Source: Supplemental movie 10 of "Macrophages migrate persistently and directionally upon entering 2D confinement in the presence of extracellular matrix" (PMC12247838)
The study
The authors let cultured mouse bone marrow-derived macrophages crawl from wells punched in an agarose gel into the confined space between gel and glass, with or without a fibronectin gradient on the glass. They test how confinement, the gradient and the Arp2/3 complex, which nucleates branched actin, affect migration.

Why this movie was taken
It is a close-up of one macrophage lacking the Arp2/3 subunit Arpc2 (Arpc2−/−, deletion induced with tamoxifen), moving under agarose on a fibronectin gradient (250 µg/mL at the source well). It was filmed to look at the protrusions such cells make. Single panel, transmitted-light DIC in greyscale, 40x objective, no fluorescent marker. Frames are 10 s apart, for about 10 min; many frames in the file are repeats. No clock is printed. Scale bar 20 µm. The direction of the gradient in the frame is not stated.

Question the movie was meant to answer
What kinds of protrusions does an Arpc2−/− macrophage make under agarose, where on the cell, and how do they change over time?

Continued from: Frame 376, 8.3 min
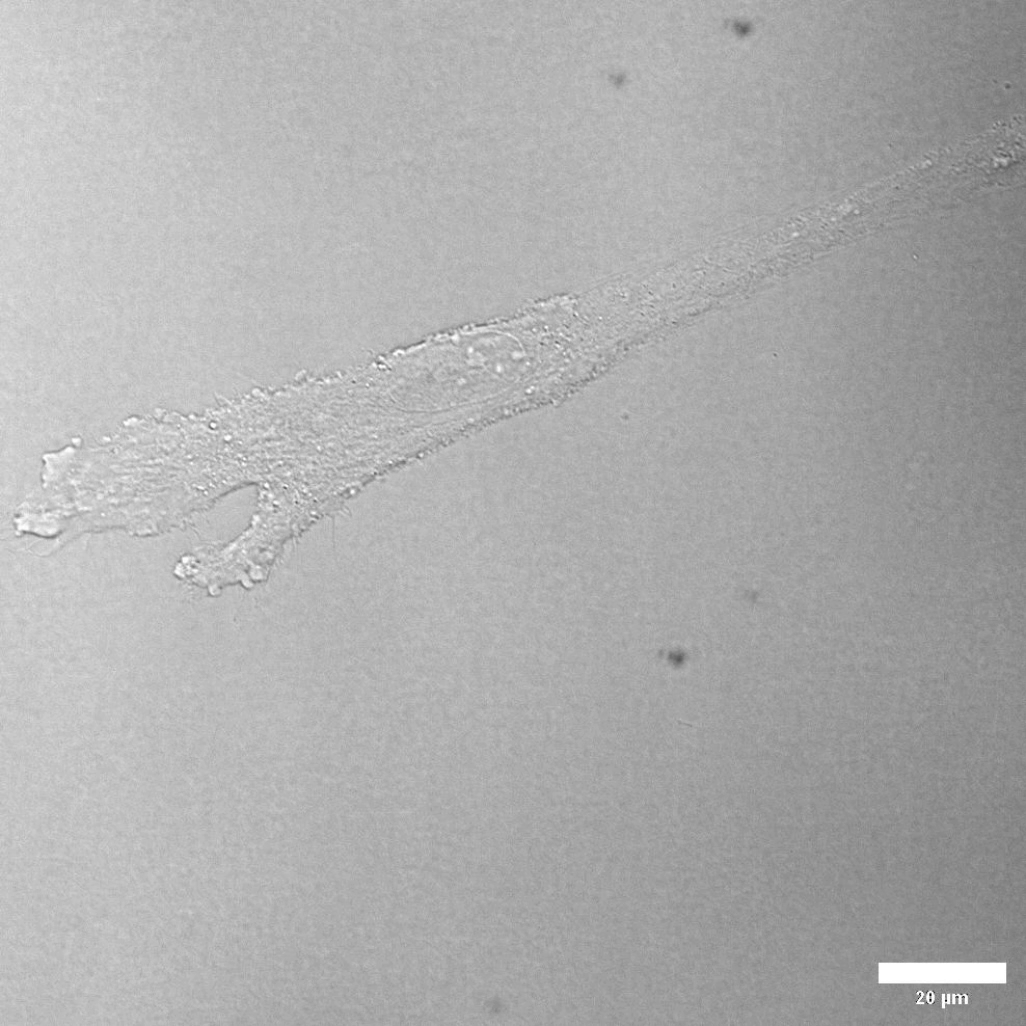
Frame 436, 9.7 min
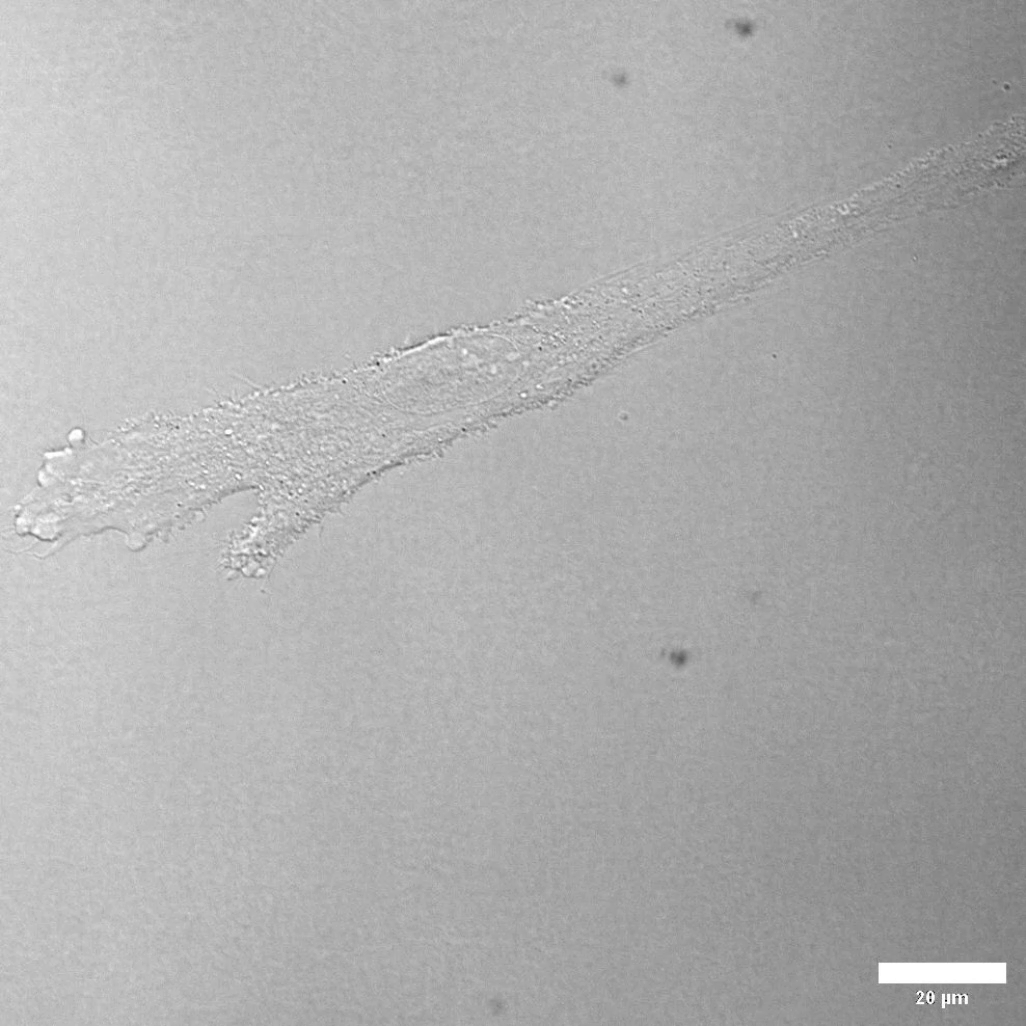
The macrophage keeps withdrawing its arm while blebbing continues on the sheet. The arm's sheet-facing end pulls back steadily by about 7 µm, and its rounded lobes give way by about 9.0 min to a narrow, granular stub covered in tiny knobs. Its tip now lies roughly 5 µm short of where it began, so the arm has lost everything its stacked blebs had added. Fine fibres trail from its outer side, probably retraction fibres, which fits myosin II pulling the arm in as its adhesions release.

On the sheet's outer flank, a compound bleb about 5-6 µm wide swells by 8.6 min, adds lobes by 8.8 min and collapses by 9.0 min. The angular flap then becomes rounded and lobed, and by 9.4 min a necked bleb about 2-3 µm wide stands at its corner. Another swells on the gap-facing side by 9.5 min. Retraction of the arm could help pressurise the sheet, but blebbing there predates it. The sheet's tip still does not advance, and no broad lamellipodium has appeared so far.

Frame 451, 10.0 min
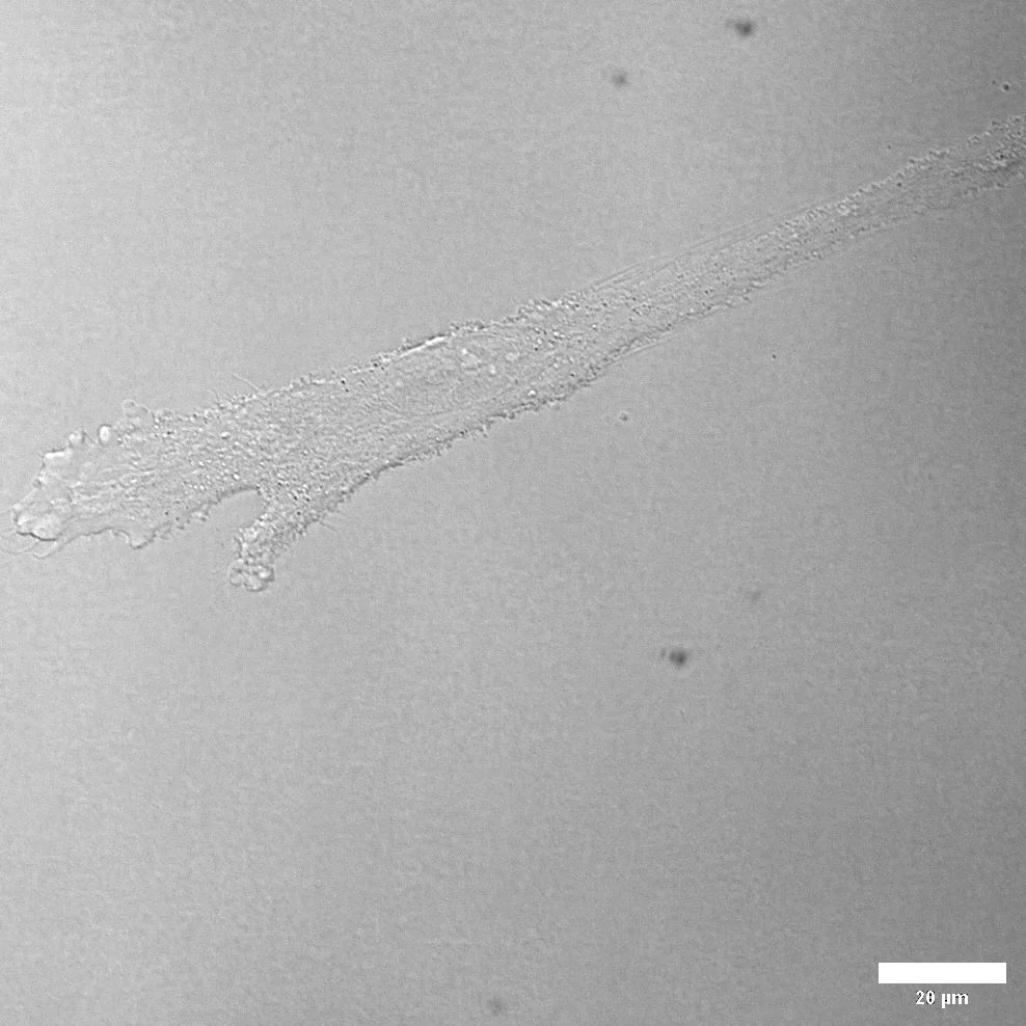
The macrophage re-inflates the arm it was withdrawing, so a retracted, granular stub can still protrude. A single smooth bleb about 3 µm wide bulges from the granular stub by 9.9 min, and by 10.0 min it is part of a cluster of lobes about 7 µm wide that carries the tip outward by about 2 µm. Contraction of the arm probably raised the pressure that drives this swelling, as bleb clusters there have formed and collapsed before.

On the sheet's outer flank, blebbing steps away from the tip. The necked bleb at the flap's corner shrinks, a neighbour about 2 µm wide rises behind it by 9.9 min, and a paler, broader lobe bulges farther back by 10.0 min. Perhaps healing cortex at one site leaves the next weak spot to yield. The gap-facing bleb flattens to a blunt point, while the sheet's tip and its fine fibres hold their place.

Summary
This Arpc2−/− macrophage stays strongly elongated under agarose and works its edge mainly by blebbing. Blebs probably form where pressure, likely myosin-driven, pushes membrane off weak cortex, and shrink as cortex rebuilds. They appear on both front arms, along the flanks and over the nucleus (clearest at 1.7 min). Most last tens of seconds to about a minute.

The knobby arm extends by adding bleb to bleb from 2.1 min. Its rosette expands sideways by 4.3 min and partly fuses by 7.0 min. Its outer end retreats from about 7.2 min and its lobes crumple from 7.7 min. By 9.7 min its tip lies roughly 5 µm short of where it began, and it re-inflates at 9.9-10.0 min.

The sheet's front moves about 7 µm, nearly all between 1.2 and 2.0 min, through one tip lobe that then persists and stays put for the remaining 8 min. A second persistent lobe cluster fills in beside it at 3.3-3.7 min. The nuclear region travels forward steadily, by about 4-6 µm over 10 min (roughly 0.5 µm/min), so the cell body does translocate slowly behind a stalled front. This supports the reading that the two arms are the leading end. Fine fibres persist near the tip, probably held by adhesions.

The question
The macrophage makes mainly bleb-like lobes, single or stacked into scalloped clusters, plus thin filopodium-like or retraction fibres. The larger blebs concentrate on the two front arms and the sheet's outer flank, while smaller knobs line the flanks (1.7 and 5.7 min). Blebs swell and collapse quickly, but clusters can persist for minutes. Some extend the sheet lastingly, whereas the arm's growth reverses (2.0, 4.3, 8.3 and 10.0 min). No broad, smooth lamellipodium appears.

The movie answers location and timing clearly, but protrusion type only partly, because DIC shows neither actin nor membrane detachment. In another Arpc2−/− macrophage under the same conditions (supplemental movie 11), the front carries branched arms tipped with filopodia and shows no comparable blebbing, so blebbing is not the only form such cells take. This movie covers one cell without a wild-type control, so it cannot show that Arpc2 loss causes blebbing or relate blebs to the gradient. In epithelial cells, Arp2/3 inhibition does increase blebbing, weaken cortex-membrane coupling and impair adhesion assembly (PMC4072770), which fits what is seen here.

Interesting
1. Bleb-built growth lasts on the sheet but not on the arm. The sheet gains its ground in under a minute and keeps it, perhaps because adhesions form beneath its lobe but not beneath the arm's. The difference in outcome is clear, but the cause is a guess. Imaging paxillin with LifeAct, on high and low fibronectin, would test it.

2. The withdrawn arm re-inflates at 9.9-10.0 min after shrinking to a granular stub. Contraction could raise local pressure that drives new blebs. However, in Arp2/3-inhibited epithelial cells pseudopods did not need myosin II (PMC4072770), so pressure need not explain every lobe. Confidence is low to moderate, as the movie ends just after this single event. Local myosin II inhibition, or imaging myosin and membrane in many retracting arms, would test the order.

3. A curved fibre near the sheet's tip keeps the same place to within about 0.5 µm while the sheet grows alongside it and the nucleus moves up behind. It may be an adherent filopodium or retraction fibre that steadies the front. The persistence is clear, its function speculative. Labelling actin and integrins, then cutting the fibre with a laser, would show whether the tip retracts.

